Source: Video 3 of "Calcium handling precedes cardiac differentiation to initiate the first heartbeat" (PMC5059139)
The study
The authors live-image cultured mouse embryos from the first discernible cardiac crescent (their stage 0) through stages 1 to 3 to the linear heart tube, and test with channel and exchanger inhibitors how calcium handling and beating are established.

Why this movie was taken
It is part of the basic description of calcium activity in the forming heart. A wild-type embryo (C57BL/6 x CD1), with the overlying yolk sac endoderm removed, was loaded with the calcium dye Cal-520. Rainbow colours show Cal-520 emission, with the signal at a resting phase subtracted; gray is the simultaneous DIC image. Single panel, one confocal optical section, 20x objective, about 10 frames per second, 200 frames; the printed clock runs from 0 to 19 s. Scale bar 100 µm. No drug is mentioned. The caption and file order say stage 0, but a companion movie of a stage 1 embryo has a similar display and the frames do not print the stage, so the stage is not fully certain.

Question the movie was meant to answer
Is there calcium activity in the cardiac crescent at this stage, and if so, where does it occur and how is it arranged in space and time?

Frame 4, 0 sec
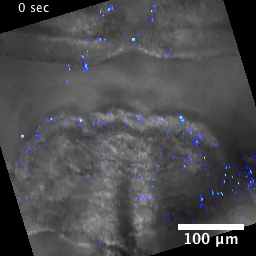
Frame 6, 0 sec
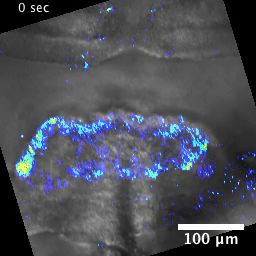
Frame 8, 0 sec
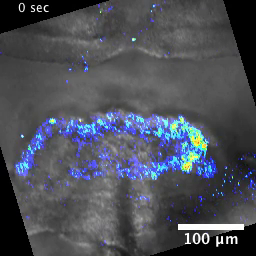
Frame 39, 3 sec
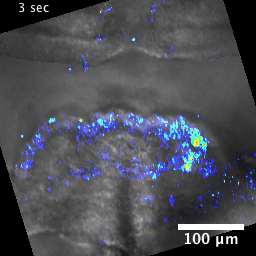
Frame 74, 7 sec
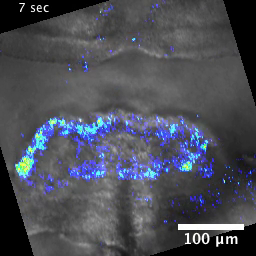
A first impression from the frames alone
A compact, cell-sized spot stays raised for about 4 s out of step with the 0.75 s rhythm. An elongated spot, very roughly 5 by 15-20 µm by the scale bar, is absent or indistinct in frames 1-18. It is present in sampled frames 23, 29, 35, 39, 40, 46, 52 and 57, is fading at 63, and is nearly gone by 69-74. It stays raised when the crescent is at rest (35, 57) and when it is firing (29, 46), so it is not scattered light from the beat. The notes called specks outside the crescent noise and reported no clear single-cell firing, but this spot holds one position and shape and has an onset and an end. It could be a slow, uncoupled calcium rise in one cell, like the seconds-long glowing the summary describes in the companion movies. That would mean asynchronous activity persists beside tissue that already beats. Debris drifting through focus, or noise raised by subtraction in shadow, remain serious alternatives. A smaller cluster in the same region at 154-160 may be a second example, but is weaker evidence.

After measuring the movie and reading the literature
Slow glow beside an already beating heart
In one mouse embryo whose heart already fires about every 0.75 seconds, a cell-sized spot just outside the heart lit up and faded once over about seven seconds without following the beat; two weaker spots nearby did something similar at other times.

What cannot be tested comes first: there is no raw dye signal, second focal plane, repeat at the same site or cell marker, and only one beating embryo with calcium colour at this scale.

The heart here is working: 26 calcium waves cross the crescent, one every 7.5 frames. Figure 2B appears to show the same embryo, labelled stage 1, so the stage 0 caption seems misplaced. The rate, about 80 per minute, is well above the 30 plotted for stage 1, an unexplained mismatch.

Just caudal to the right-hand limb in the picture, one spot of about 8 by 20 um behaves differently. It begins to rise at frame 13, peaks near frame 42, falls to half at frame 65 and is near the floor by frame 85. It holds position over frames 19-60 and carries almost no beat (0.9 units against 41 in the crescent). The observation is confirmed.

Subtraction is not the cause: the reference is frame 191, and a constant cannot give this rise and fall. The embryo's grey image is stable to 0.05 px, and time-shuffled noise does not reproduce the bump. Two weaker events lie in the same row, peaking near frames 91 and 165; none of the 3 sites carries beat power.

Several measurements go the other way. A speck is present at the spot before the rise, and after frame 67 the fading residue shifts about 7 px sideways. Grey at the spot dips by about 1 unit while it is lit. Other coloured sites in or near the row fade together, and one nearby speck partly follows the spot (r 0.56). The sites follow a tissue edge. A drifting body or local focus change therefore remains possible, together about a third.

The time course fits the paper's stage 0 events: time to peak 0.79-11.9 s in print, median half-width 4.0 s for 52 events in Video 4, against 4.5 s here. That range is broad, so the match is permissive. A slow calcium transient in one cell is the best reading, about 65%.

The paper describes such events inside the crescent before beating and propagating waves from stage 1; I found no mention of slow events beside a beating crescent. A 2025 paper names only the node and crescent as known sites, and adds visceral endoderm at E5.5. What is new is small: one clear and two weaker events in one embryo. Cell type and mechanism are untested, and since the spot lies outside the beating tissue, 'asynchronous heart activity persists' is not shown.

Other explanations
1) Fluorescent particle or dying cell passing through or along the focal section, about 18%: for, preceding speck, sideways shift of the residue after frame 67, grey dip; against, fixed position for 4 s while lit, no particle visible in the uncovered frame averages before and after. 2) Local out-of-plane movement of dye-bright cells at a fold edge, about 14%: for, the sites lie along a grey edge at y about 194-196, and the other coloured sites in or near this row (x147, x202, x152) decline together (pairwise r 0.78-0.81), with r 0.74 between x147 and the spot and 0.56 between a nearby speck at x177,y184 and the spot; against, the three event sites have r of -0.13, -0.40 and -0.19. That is a weak test, since non-overlapping peaks give negative values almost by construction. 3) Subtraction, noise or compression, about 3%: frame 191 is blank of colour and so is the reference; a constant reference cannot make a rise and fall at frames 13-85. The row sits within one possible compression block row (192-208), so shapes are not trusted. 4) Light scattered from the beat: excluded at the clear site (0.9 against 41). If it is calcium, foregut-lip endoderm or head mesenchyme versus late heart progenitor cannot be separated.

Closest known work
Nearest, opened: PMC5059139 (source): same dye and slow single-cell kinetics, but before beating and inside the crescent. What is left as new: 1 clear and 2 weaker slow events outside the crescent of 1 beating embryo. PMC12548847 (opened at passages): slow calcium transients in visceral endoderm at E5.5; states that calcium oscillations had only been seen in the node at E7.5 and the crescent from E7.75; different stage and tissue, makes endoderm a plausible source. PMC4285868 (opened at passages): Rhod-2 method precursor, progressing transients at E8.0; no slow single-cell events in the passages read. PMC5731822 (opened at passages): only cites the source's propagating transients. PMC5007377 (abstract only): chick foregut-lip endoderm as heart organizer, no calcium. Ten searches gave no report of slow events beside a beating crescent; zebrafish first-heartbeat work was searched for but not retrieved.

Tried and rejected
Beat scatter (no beat component). Unstructured frame noise (time-shuffle). Reference-frame artefact as the cause (reference is frame 191). Whole-embryo drift (at most 0.05 px). A wave along the row: order x171, x191, x180 is not sequential. Not counted as events: x147 and x202 and the head specks, which are bright from the start and mainly decline; coloured pixels outside the heart fall from 593 to 356 per frame, consistent with bleaching or settling toward the late reference. Not rejected: a moving body and local focus change.

